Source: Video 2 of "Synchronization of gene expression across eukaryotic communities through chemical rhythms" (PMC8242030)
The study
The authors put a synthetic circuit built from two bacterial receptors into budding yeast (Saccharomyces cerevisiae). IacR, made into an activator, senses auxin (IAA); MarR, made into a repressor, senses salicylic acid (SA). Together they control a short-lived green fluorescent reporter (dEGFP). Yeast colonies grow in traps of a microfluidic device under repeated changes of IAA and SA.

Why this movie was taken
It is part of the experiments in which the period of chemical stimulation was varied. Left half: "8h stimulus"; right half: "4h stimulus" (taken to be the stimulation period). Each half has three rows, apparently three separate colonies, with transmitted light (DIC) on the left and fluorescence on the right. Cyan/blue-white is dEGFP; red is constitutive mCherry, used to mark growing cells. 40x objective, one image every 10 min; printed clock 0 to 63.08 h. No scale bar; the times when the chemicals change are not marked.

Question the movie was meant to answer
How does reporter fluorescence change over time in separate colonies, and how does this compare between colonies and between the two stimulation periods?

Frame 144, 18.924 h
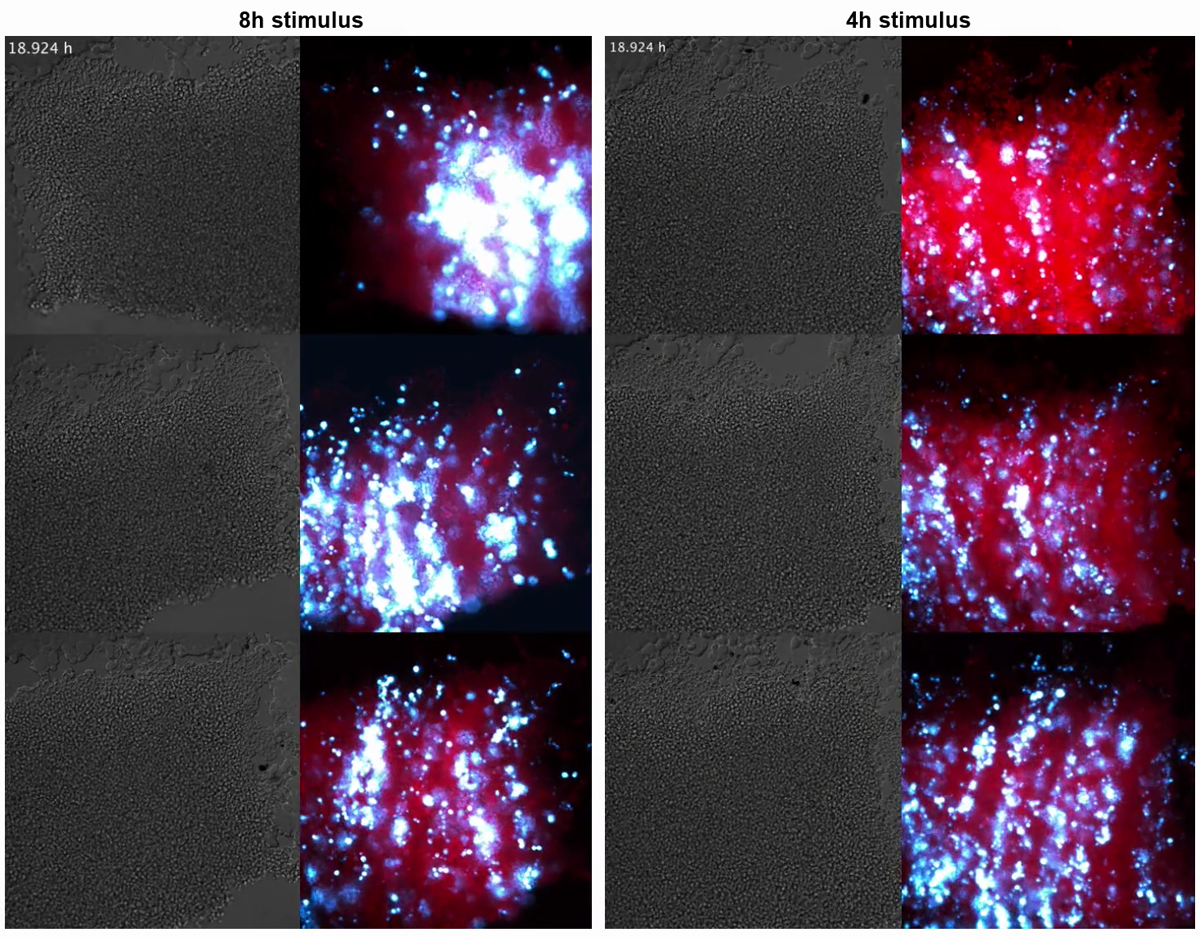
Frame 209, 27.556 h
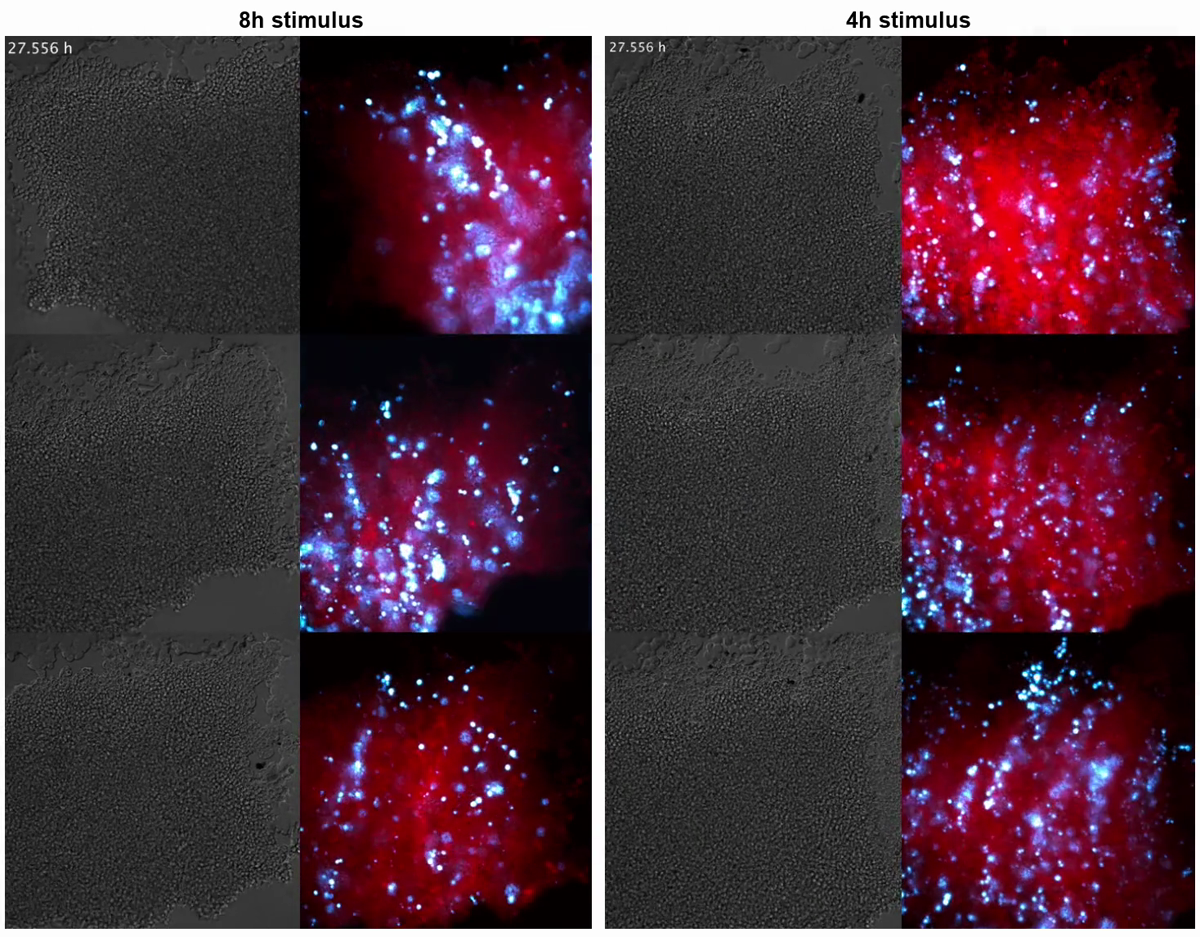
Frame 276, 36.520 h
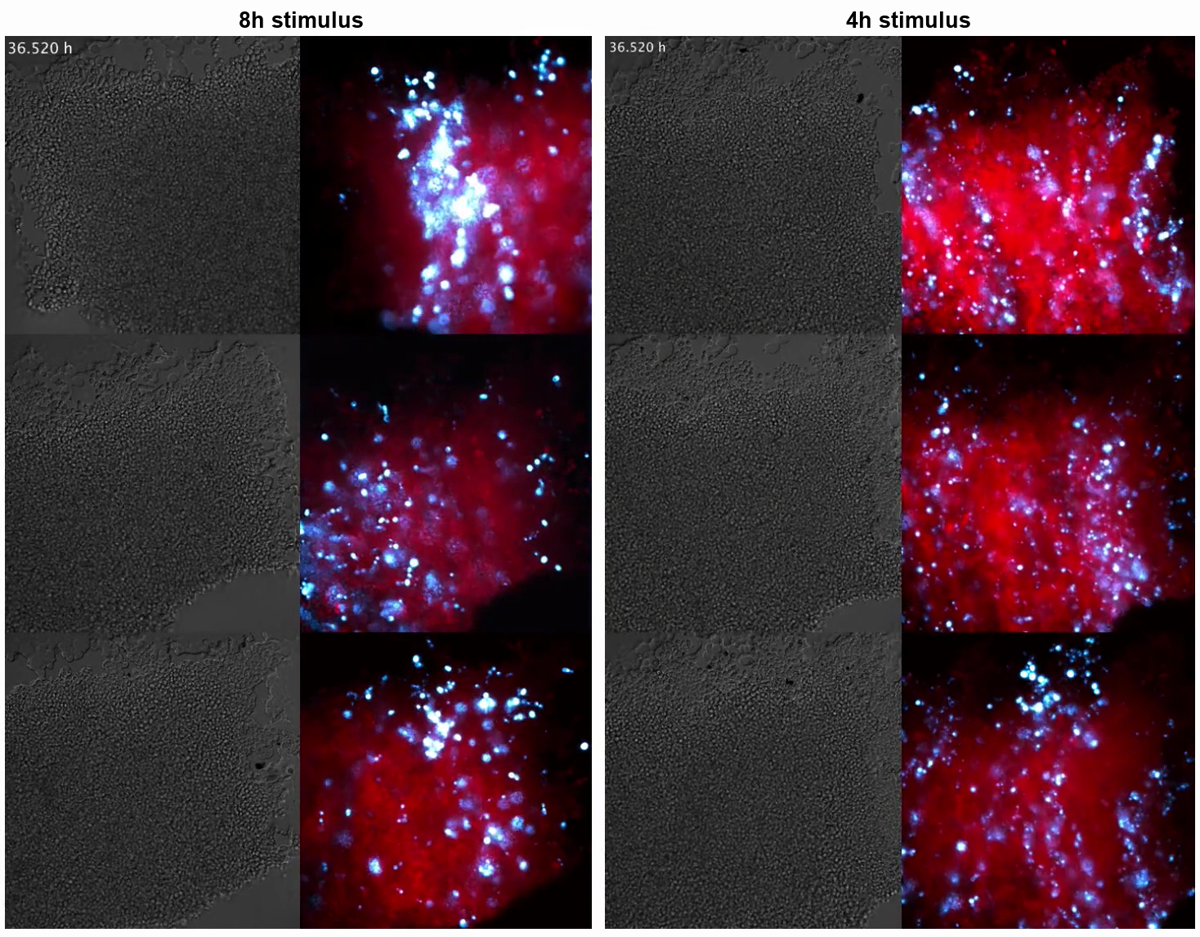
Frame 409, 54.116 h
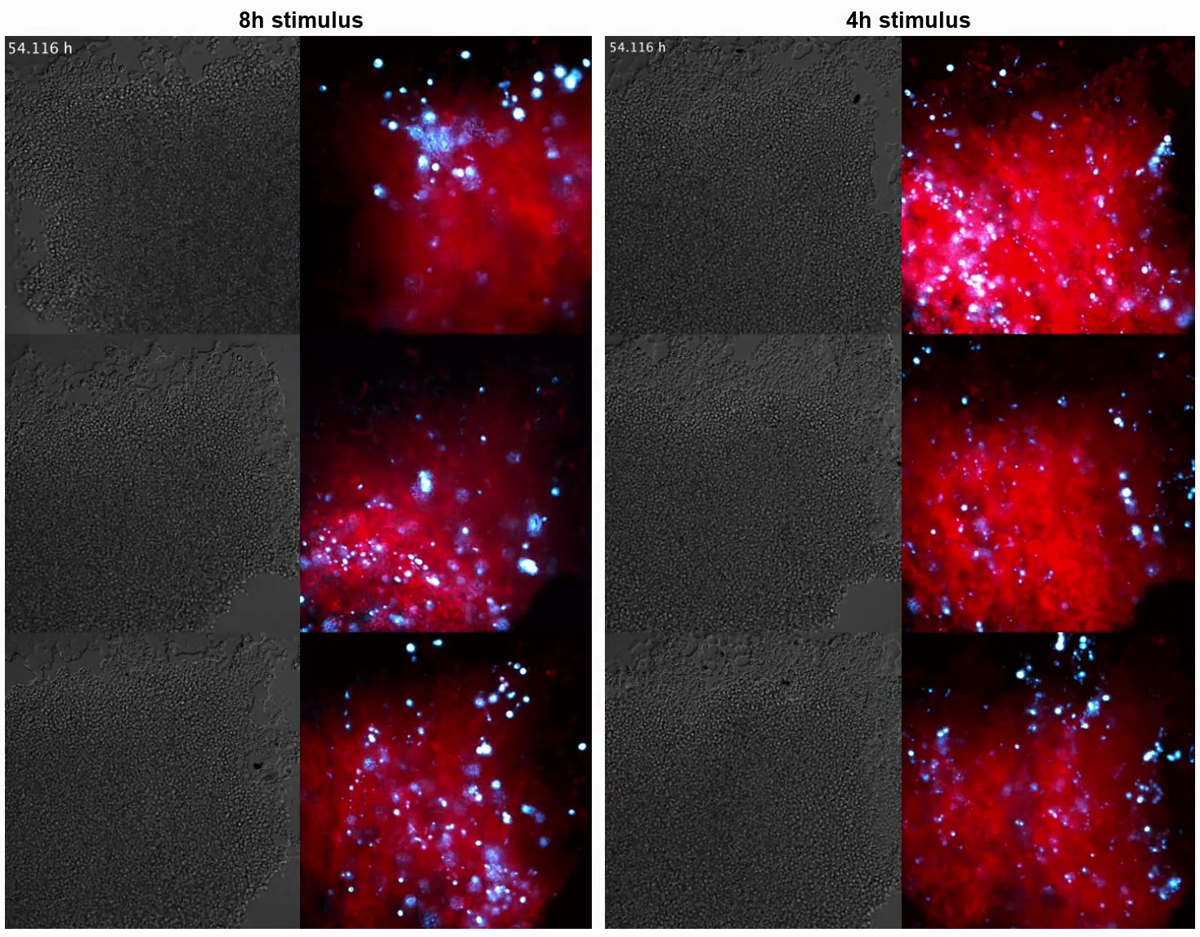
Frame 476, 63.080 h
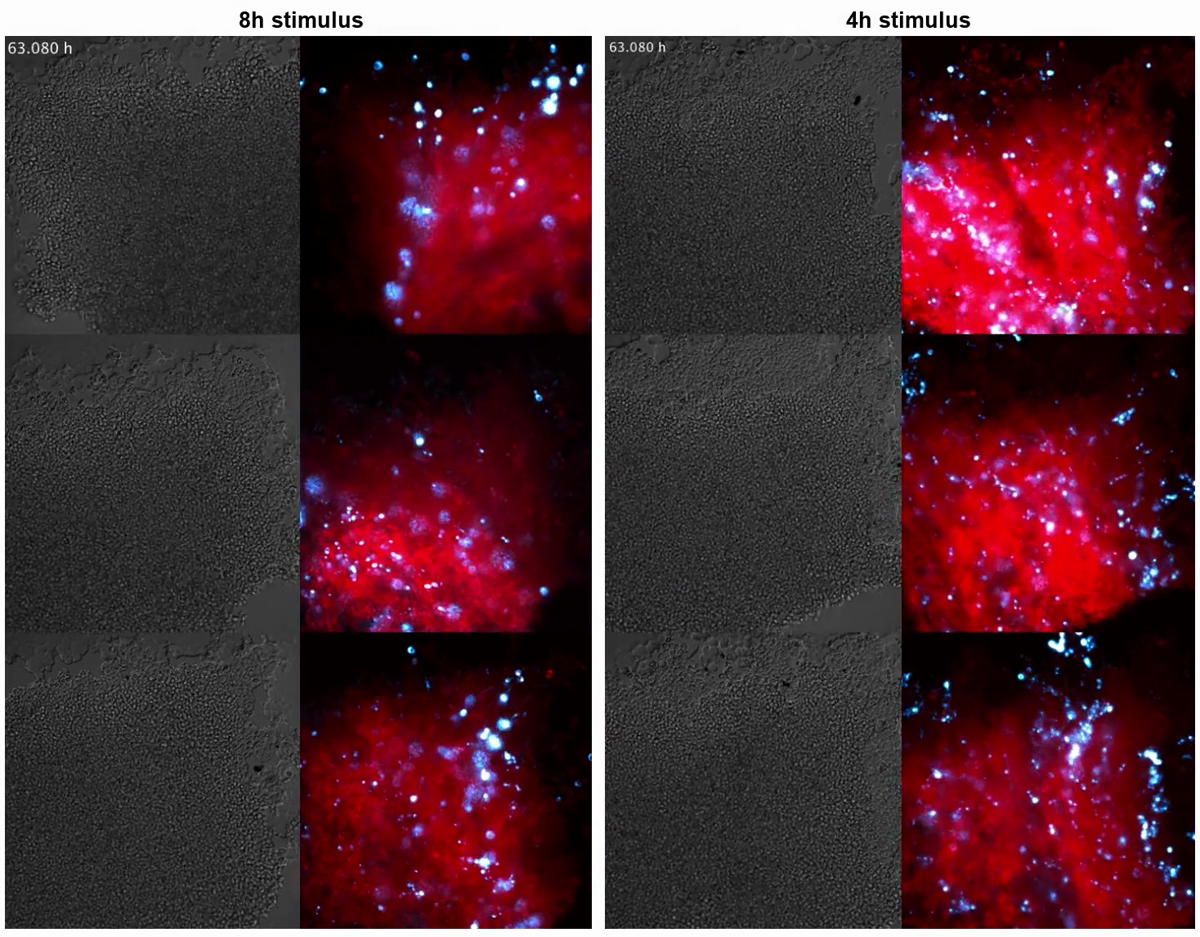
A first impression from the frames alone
Inducible dEGFP retreats from colony interiors to flanks and margins as an mCherry-rich, weakly responding core forms. Seen: early pulses fill the interiors. From about 28-30 h the strongest cycling signal lies along flanks and margins: a narrow band in the top 8h colony, a flank strip in the 4h colonies, and the outer zone of the middle 8h colony (frames 421-448). The cores are then strong in mCherry and weak in pulsing dEGFP. The notes treat this mainly as lineage sorting. Because it recurs in separate colonies at similar positions, inference favours a position effect: poorer ligand or nutrient access, slower growth or a changed metabolic state in packed cores. The top 4h colony is a partial exception, since part of its interior keeps pulsing late. A position effect would mean colony averages mix two populations, and the amplitude loss would not be a property of the circuit itself.

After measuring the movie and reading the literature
Pulses fade in slow-growing colony interiors
In three of six filmed colonies of engineered yeast (probably four), the chemically driven green pulses fade more in the interior than near one flank, and all six interiors also expand more slowly with time, although one slowed interior keeps pulsing and the cause is untested.

Engineered yeast colonies answer alternating auxin and salicylic acid with pulses of a short-lived green reporter. The first reader saw pulses retreat from all six interiors to flanks. Measured by cycle, this holds clearly in three of six colonies and probably in a fourth. The interior-to-outer amplitude ratio falls from 1.19 to 0.46, 0.99 to 0.69 and 0.73 to 0.44 in the clear cases; in the top 8h colony it depends on colour channel because early frames saturate. The top 4h and middle 8h colonies barely change on this measure. A new mCherry-rich core is clear in only one colony; centres were redder from the start.

The cause is not tested. Re-plating, a tracer dye or spatial images of an integrated circuit would decide, and the movie offers none.

What it does offer is motion in the transmitted-light images. Interior expansion falls with time in all six colonies, while the three 4h flanks stay fast. Late amplitude correlates with local expansion in six of six, but partly because both follow position: other colonies' expansion maps often predict as well. Two results count against simple growth control. The top 4h colony has the same gradient and keeps pulsing, and in the top 8h colony amplitude rose while expansion fell.

Lineage or position? Over about nine hours, tissue followed with the flow predicts the next pulse map better than fixed places in 24 of 30 comparisons, so patches have memory. Over about eighteen hours fixed position predicts better in six of six, and parcels tracked into the core lose amplitude in five of six, although tracking error grows. I therefore favour position-linked physiology, modestly, with lineage or plasmid copy loss a serious rival: the circuit is episomal. Nutrient limitation is inference. Late ligand arrival is unlikely in the 4h colonies, where core peaks trail by at most about one frame after the first cycles; the 8h colonies cannot test this.

In Movie 3, two of three open-loop colonies shift similarly, negative feedback is mixed and positive feedback shows no shift.

The paper plots this experiment as community traces in Fig. 3 and Supplementary Figs 8 and 9, from selected regions, normalised to mCherry and detrended. Its 4h images stop at 20 h. I found no within-colony map. Slower inner expansion and position-dependent expression in packed yeast are known from PMC6624017. What remains is a new case: a driven synthetic circuit losing amplitude inside some colonies, a caution for reading colony averages.

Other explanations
1. Lineage sorting or episomal copy loss: about 0.35 as main cause, not excluded. For: circuit on medium-copy episomal plasmids; streaks keep identity while flowing; over about 9 h, flow-tracked tissue predicts the next amplitude map better than fixed position in 24 of 30 comparisons; interiors descend from a narrow slow upstream zone, or from outside the image in 8h middle; 4h top escapes. Against: over about 18 h the advantage reverses in 6 of 6; dim regions expand more slowly, not faster.
2. Poor IAA/SA access: about 0.07. Against: 4h core peaks trail the flank by 0-10 min after the first cycles (3 of 3 colonies) with no growth of lag as amplitude falls (10 min sampling). 8h timing is too ragged to test (lags -60 to +80 min). A steadily lower dose in the core is not excluded.
3. Display, thickness or vignetting: about 0.08. Saturation and unknown display scaling change the ratios (8h top). Fixed optics do not explain change in time, but thickening could.
4. Bright cells retained in a stagnant flank: rejected as main cause; flow is fastest near, though not at, the flank.

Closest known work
PMC6624017 (passages opened) is nearest: yeast monolayers in microfluidic chambers build nutrient gradients, local expansion decreases with distance from the source, and gene expression follows position. Left as new: an externally pulsed synthetic circuit whose amplitude falls inside some packed colonies.
PMC9711524 (passages opened): same group, same receptors, traps and processing; no within-colony loss in the passages read.
PMC9093743 (listing only): nutrient gradients and expression in bacterial colonies. PMC5485127, PMC5694506 (listings only): instability of yeast episomal plasmids.

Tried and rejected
All-six-colonies claim. General rise of core mCherry. Flank stagnation. Growth slowing as a sufficient or time-locked cause. Splices. 8h Fourier phase (detrending over one period removes the fundamental) and 8h peak lags (too ragged). Single distance axis fails for 8h middle. Early amplitude-expansion correlation is near zero in the three 4h colonies (-0.01, -0.10, -0.08) and 0.06-0.31 in 8h. Movie 4 not quantified.

